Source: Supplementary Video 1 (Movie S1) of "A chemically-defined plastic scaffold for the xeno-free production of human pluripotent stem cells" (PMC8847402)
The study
The authors make a synthetic culture coating, the CPB scaffold (a polyvinyl butyral-based polymer carrying a short RGD-containing peptide), and test human pluripotent stem cells on it for attachment, expansion and directed differentiation.

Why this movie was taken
It belongs to the test of cardiac differentiation on the scaffold. Human induced pluripotent stem cells, line 253G1, were put through a chemically defined cardiac protocol (CHIR99021 for 24 h, later XAV939, in RPMI1640/B27 without insulin, then with insulin from day 7). The supplement gives the time of filming as day 13 of differentiation; the main text cites the movie with its day 14 analysis. It is a single-panel transmitted-light view with no fluorescent marker described; the blue-green tint is not stated to report anything. No clock or scale bar is visible in the supplied frames, and frame interval, duration and scale are not stated.

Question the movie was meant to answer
Is there any movement in the culture at this stage and, if so, where is it and what is its pattern in time?

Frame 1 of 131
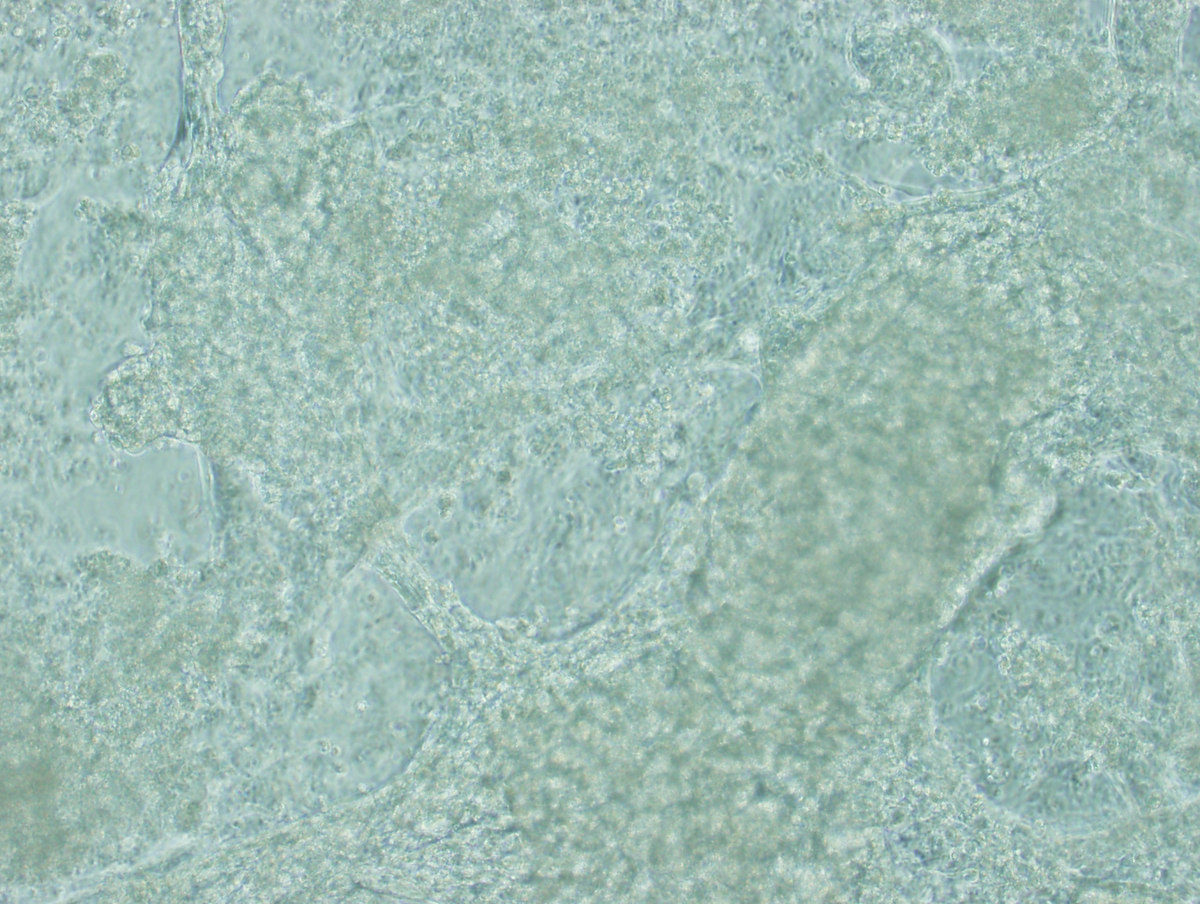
By day 13 of cardiac differentiation, the iPSC-derived culture has built a multilayered tissue instead of a uniform sheet. Cells are piled into thick, granular mounds where individual outlines are lost, and cords join these mounds across thinner or nearly bare areas of scaffold. One cord bridges two thin areas as a taut strap with smooth, concave margins and lengthwise striations, probably elongated cells and matrix under tension; that shape fits a tissue pulling against RGD-anchored attachments, but passive tension alone could produce it.

In this protocol, CHIR99021 activates Wnt signalling to drive mesoderm, and XAV939 then suppresses it to favour cardiac fate. In other hPSC cultures, cardiomyocytes begin beating spontaneously around the second week: pacemaking depolarisation opens calcium channels, sarcoplasmic calcium release amplifies the signal, and actomyosin shortens until calcium is pumped away. Gap junctions spread the excitation, so connected cells shorten almost together.

The movie tests whether that machinery works here. Rhythmic, recoiling displacement would point to cardiomyocytes, whereas slow drift would suggest migration or remodelling. A single unlabelled frame cannot show whether the tissue is resting or contracted, nor which cells are cardiac; stromal and other non-cardiac cells are probably mixed in. The cords and the edges of the mounds should reveal any pull most clearly.

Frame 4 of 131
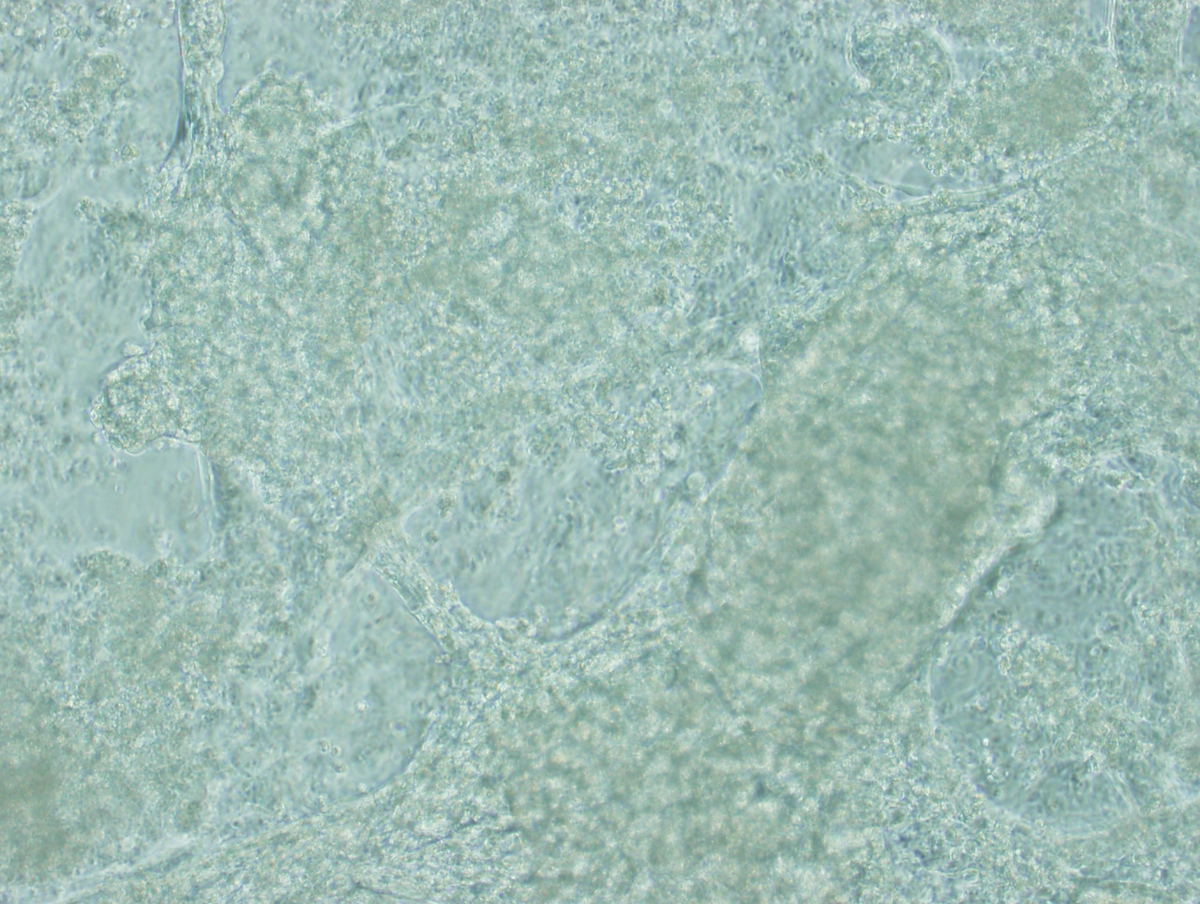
The culture shows no clear contraction over these few frames. The striated strap, the edges of the bare areas and the thick central mound all hold their places, so no measurable pull is reaching the cords or attachments where it should show best. The granular texture of the broad mound beside the strap changes faintly, but its borders do not shift with it. That is no more than frame-to-frame flicker or image compression could produce, so I would not call it a twitch.

This stillness does not argue against cardiomyocytes. Spontaneously beating hPSC-derived cardiomyocytes spend much of each cycle relaxed, with cytosolic calcium low and few crossbridges engaged, while pacemaking current slowly brings the membrane back to threshold. These frames may fall in such a pause, or this tissue may simply not contract. With the frame interval unknown, the length of the pause cannot be judged. If the tissue is relaxed, this is a useful resting reference for later movement.

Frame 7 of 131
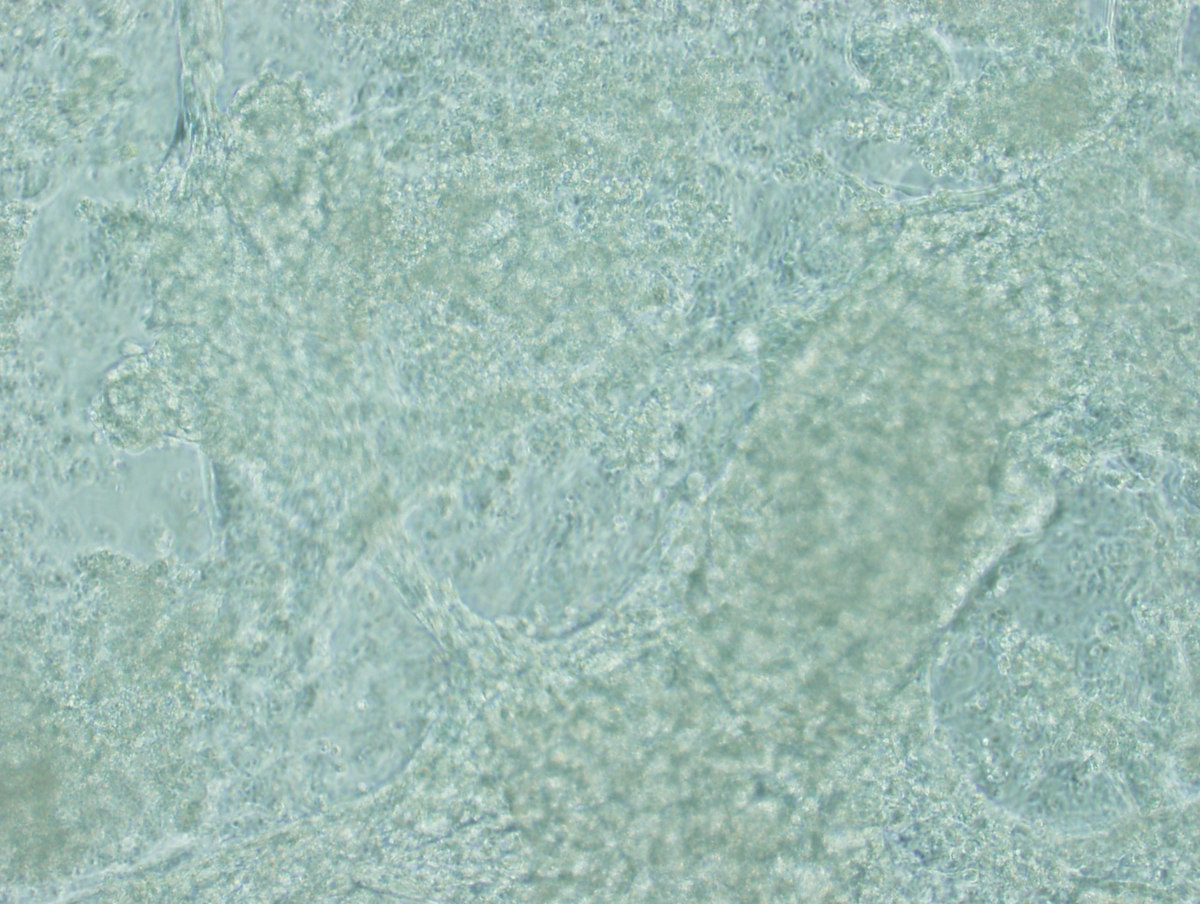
The broad granular mound beside the strap has probably just begun to contract. It holds still through frame 6, then its grains abruptly smear in frame 7, in places into short streaks running roughly along the strap's axis. The strap's striations and the mound's border toward the thick central mass soften too, while the thick mass itself and the tissue beyond it stay comparatively crisp. Knocking the dish or losing focus should blur the whole field, so tissue moving during the exposure fits better, although video compression may add to the softening.

Such a sudden start after stillness suits excitation-contraction coupling: an action potential admits calcium, the sarcoplasmic reticulum releases more, and many coupled cells shorten together. Migration would be far slower. The strap and thinner areas may simply be dragged along, so motion alone does not make them cardiac. The earlier stillness now looks more like a pause between beats, but recoil and repetition have yet to be seen.

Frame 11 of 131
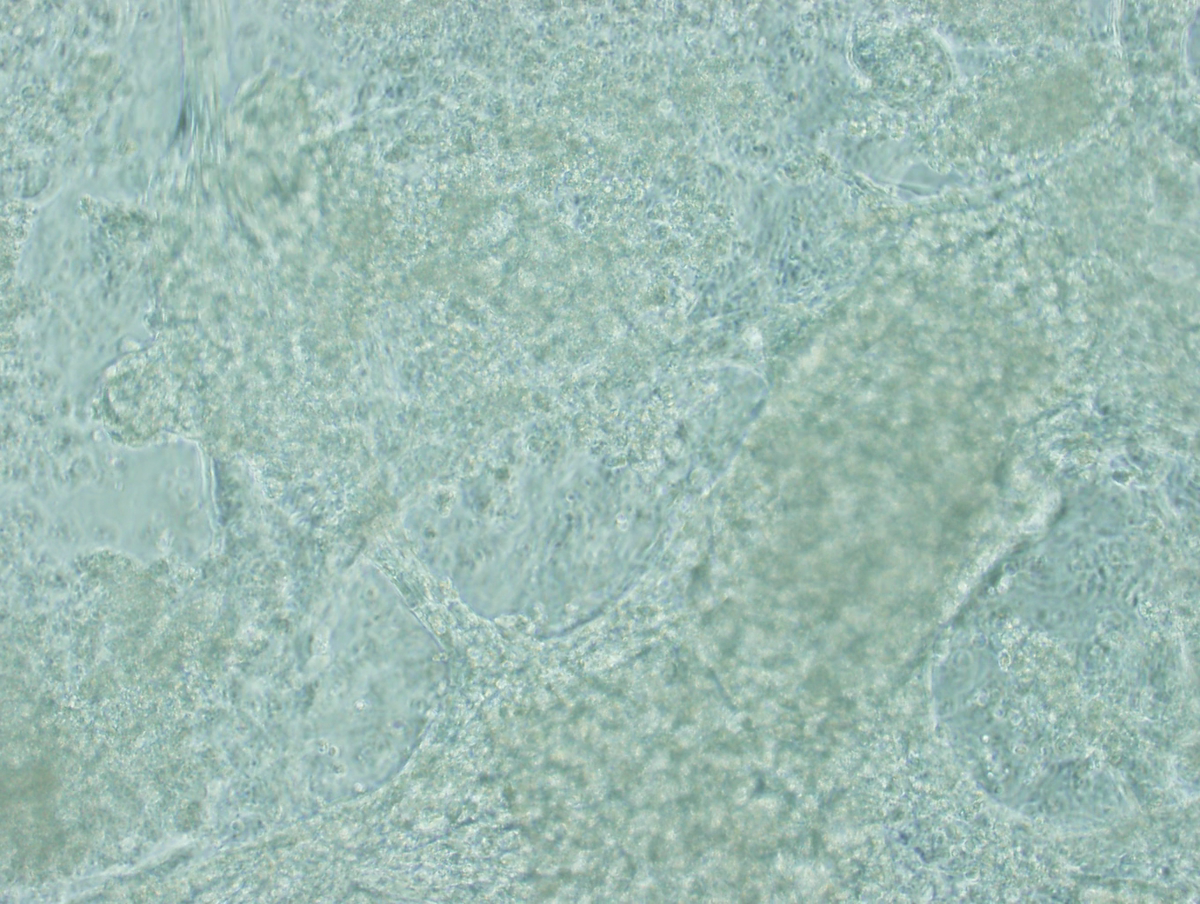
The broad mound finishes a brief twitch of its own, and a wider contraction follows almost at once. At frame 8 the mound draws tissue in from both sides: the strap is pulled toward it by about a tenth of the strap's width, and the cord on the mound's far side slides toward it too. The area of the mound between them shrinks by roughly 2%, while the thick central mass hardly moves and does not shorten. By frame 9 much of this has recoiled, so the smear in frame 7 was the start of a real, local pull.

At frame 10 the central mass joins in. It and its free edge shift away from the broad mound, and its own far half shrinks by about 2%, so it is probably contracting and not merely towed. The mound shortens again, with the cord still drawn in. In frame 11 the cord smears along its length as it reverses and moves away from the mound.

The middle of the mound and the thin tissue beyond the strap barely move, which rules out a jolt to the dish. In cardiac tissue, one part firing alone and then the rest following suggests patches of cardiomyocytes that can each start a beat; a poorly coupled mound leading a delayed mass would look similar. Full recoil of the wider pull is not yet visible.

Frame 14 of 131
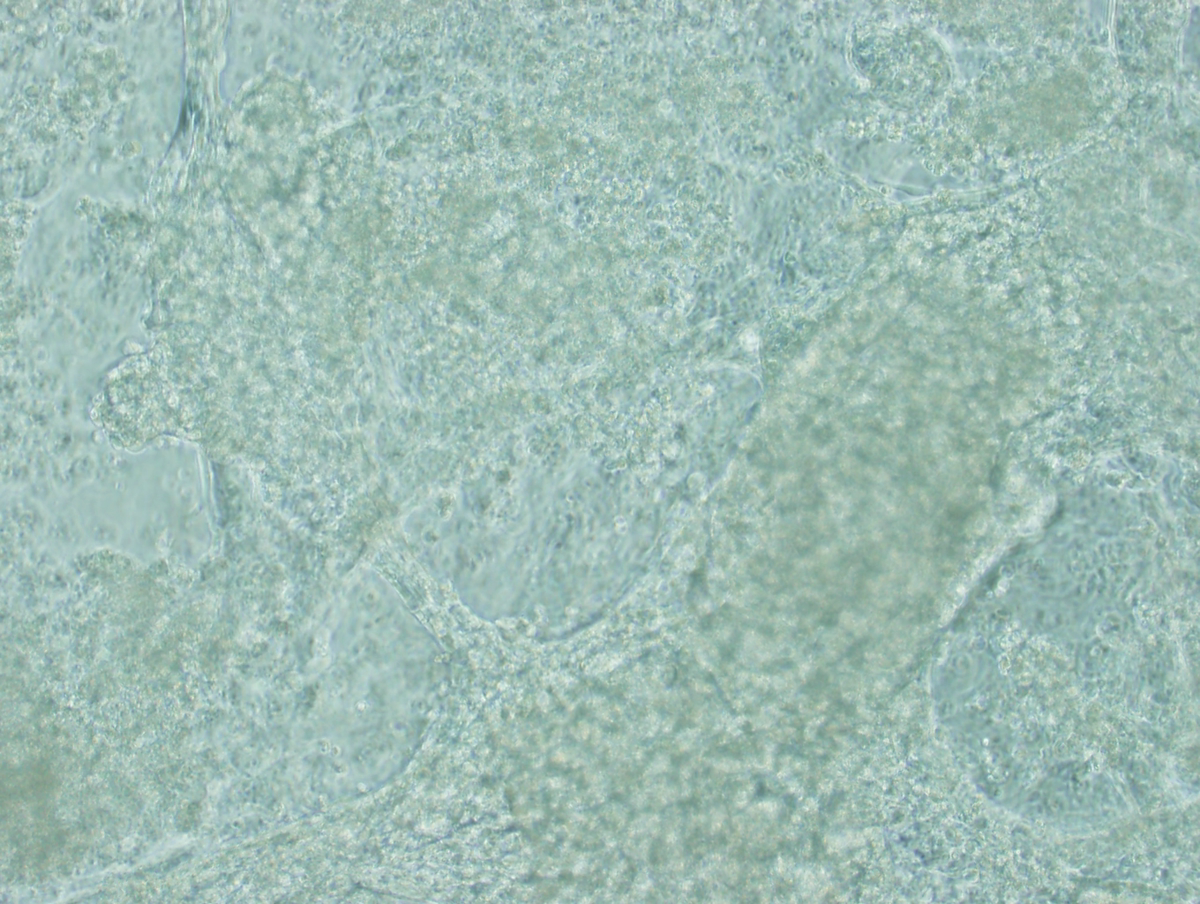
The tissue relaxes in one place while it is still being pulled in another. The thick central mass, which had shifted away from the broad mound, is mostly back by frame 12 and close to rest by 13. The cord on the far side of the mound does the opposite: at frames 12 and 13 it sits at its greatest displacement, shifted away from the mound by nearly half its own width, and at frame 14 it is only about halfway back. It is sharp at its peak because it has briefly stopped, not because it has relaxed.

The corner of the mound follows the cord by about half as much, the small mound beside the bare scaffold by a quarter, and the middle of the mound hardly at all. A pull that fades with distance from the cord suggests force arriving along it, probably from contracting tissue beyond its far end, outside the view. The corner, which had just shortened, is now stretched by this pull.

A quick pull and return fits a twitch far better than migration or remodelling. In cardiomyocytes generally, SERCA and sodium-calcium exchange lower cytosolic calcium, crossbridges detach, and stretched matrix restores length; calcium is not measured here. The late cord movement suggests excitation reaches that tissue after the mass, or that its cells shorten more slowly. Repetition is still needed to establish beating.

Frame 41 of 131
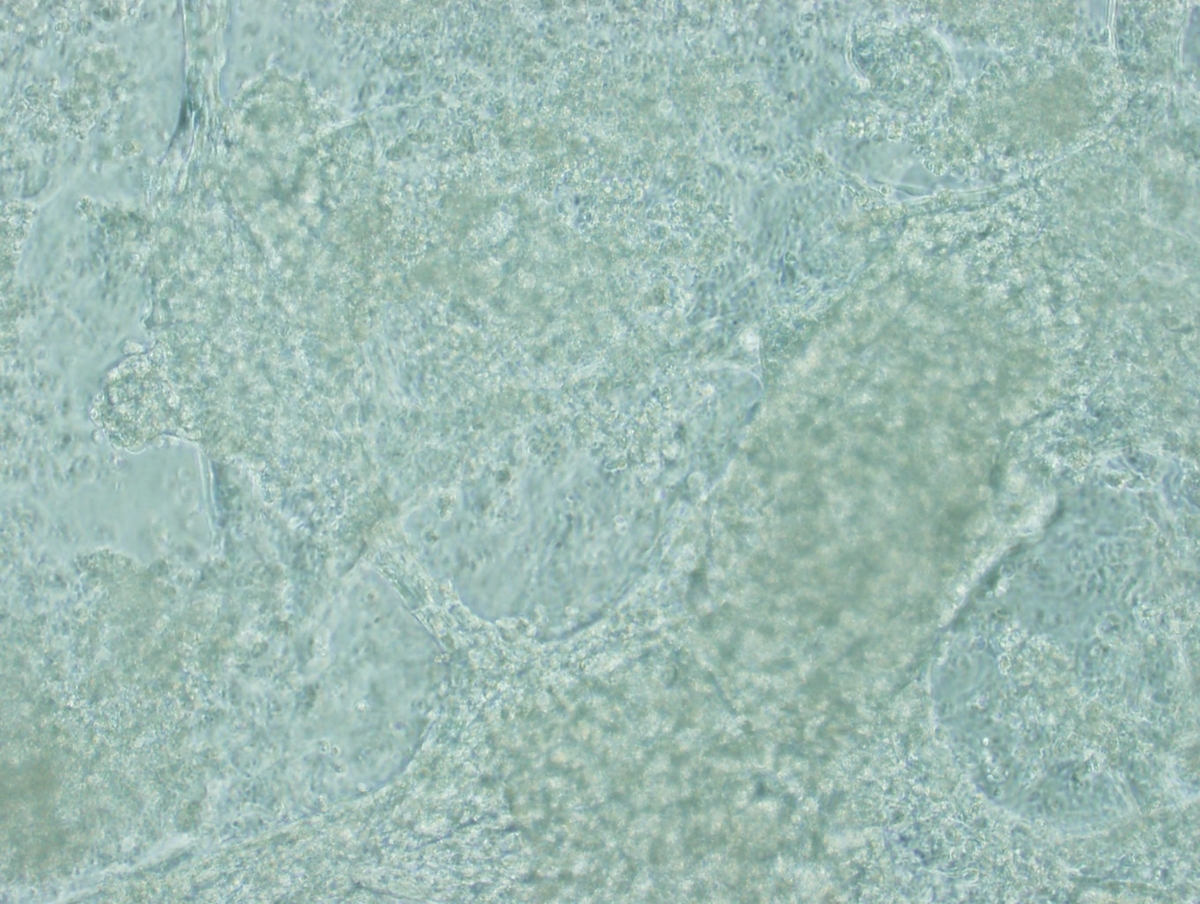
The tissue is beating: two further twitches supply the repetition that was missing. After the cord settles by about frame 17, everything is still until frame 23. The thick central mass then shifts away from the broad mound, peaking at frames 24 to 25, and the far-side cord swings away from the mound at frame 26; both have nearly recoiled by 29. After a quiet stretch to frame 36, the mass moves again at 37 to 38 and the cord peaks at 39 to 40. The pulls of the mass begin 13 to 14 frames apart, so it spends most of each cycle relaxed.

Each beat follows the order seen before. The mass and the corner of the mound shorten first, the cord is briefly drawn toward the mound, and then it is pulled out the other way while the mass relaxes. At frame 41 the mass is close to rest but the cord is still more than halfway displaced.

This strongly favours spontaneously active cardiomyocytes over migration or remodelling. Pacemaking currents probably bring coupled cells back to threshold between beats, and each action potential then triggers calcium release and shortening, though the movie does not measure these steps or locate the pacemaker. Strap, mounds and bare rims return to the same resting places between beats, so their junctions, matrix and RGD anchorage appear to bear the load elastically.

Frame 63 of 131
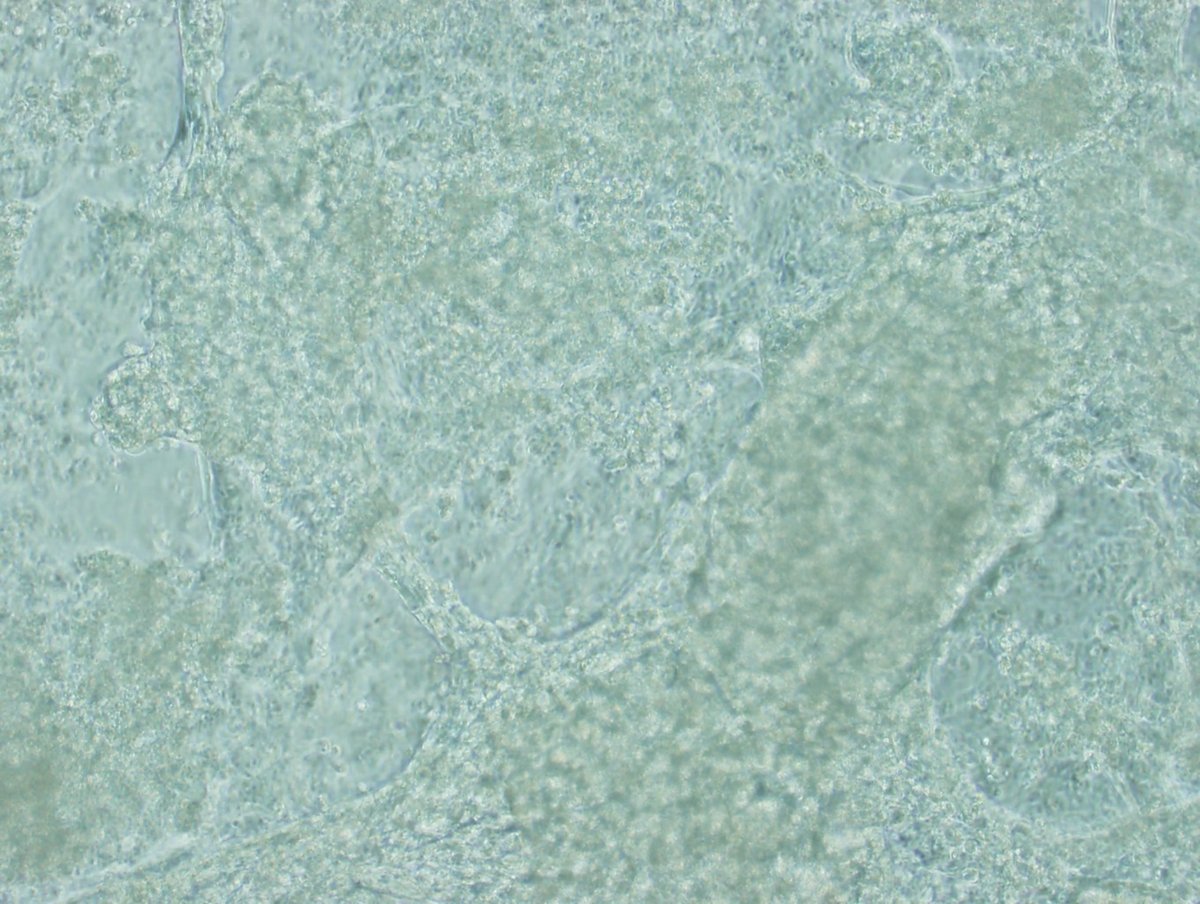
The cardiac tissue takes a longer rest and then beats with full strength. The cord has nearly recoiled by frame 43, and the central mass, cord and mound corner all stay still through frame 55. The next beat starts at frame 56, about 19 frames after the last one, where earlier gaps were 13 to 14.

This beat involves the same regions in the same order. The thick central mass moves away from the broad mound at 56 and peaks at 57, the cord and mound corner smear at 57, and the cord is fully displaced at 58 and 59. The mass is back near rest by 60 and the cord by 61 to 62. The corner's crease fades and the cord's striations fan out only while the cord is pulled, and both are restored afterwards.

The mass and cord move as far as in earlier beats, so contraction itself has not weakened; what changed is when the beat was started. In cardiomyocytes generally, a slower pacemaking depolarisation or a takeover by another pacemaking site could lengthen one interval. The cord follows the mass slightly sooner than before, which would fit faster spread through well-rested cells, but one beat cannot establish that. Mounds, strap and bare rims keep their layout, so repeated loading has caused no visible detachment.

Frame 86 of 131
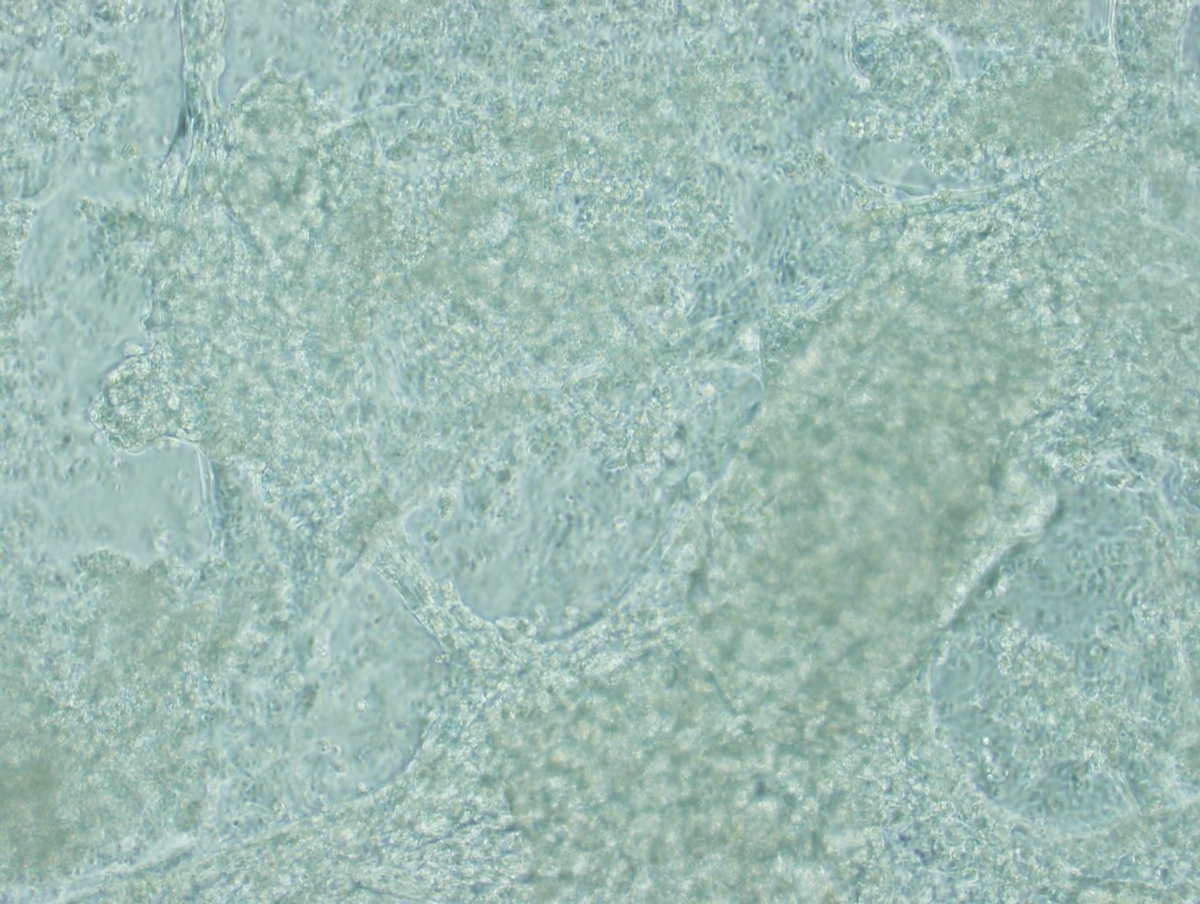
The cardiac tissue returns to its shorter rhythm after the long pause. One beat starts at frame 68, about 12 frames after the previous one: the thick central mass peaks at 69, and the far-side cord is pulled away from the broad mound at 70 to 72. After a quiet spell from about 75 to 79, another beat begins at 80 to 81, 13 frames later, with the mass peaking at 82 and the cord at 83 to 84. By 86 the mass is nearly back, while the cord is about a third short of rest.

Both beats repeat the same sequence. The corner of the mound where the cord enters shortens by 2 to 3% as the mass does, drawing the cord inward; one or two frames later the cord reverses and stretches the corner. The pull weakens from cord to corner to the small mound beside the bare scaffold, as expected of tissue held by its anchorage.

The cord is pulled out within about two frames but needs longer to settle, with a slow tail after the main recoil. That fits cardiomyocytes, in which calcium release recruits crossbridges faster than calcium removal and elastic recoil restore length, although viscoelastic matrix could also give the tail and calcium is not measured here. The layout matches frame 63 at rest, with no visible tearing or lasting creep.

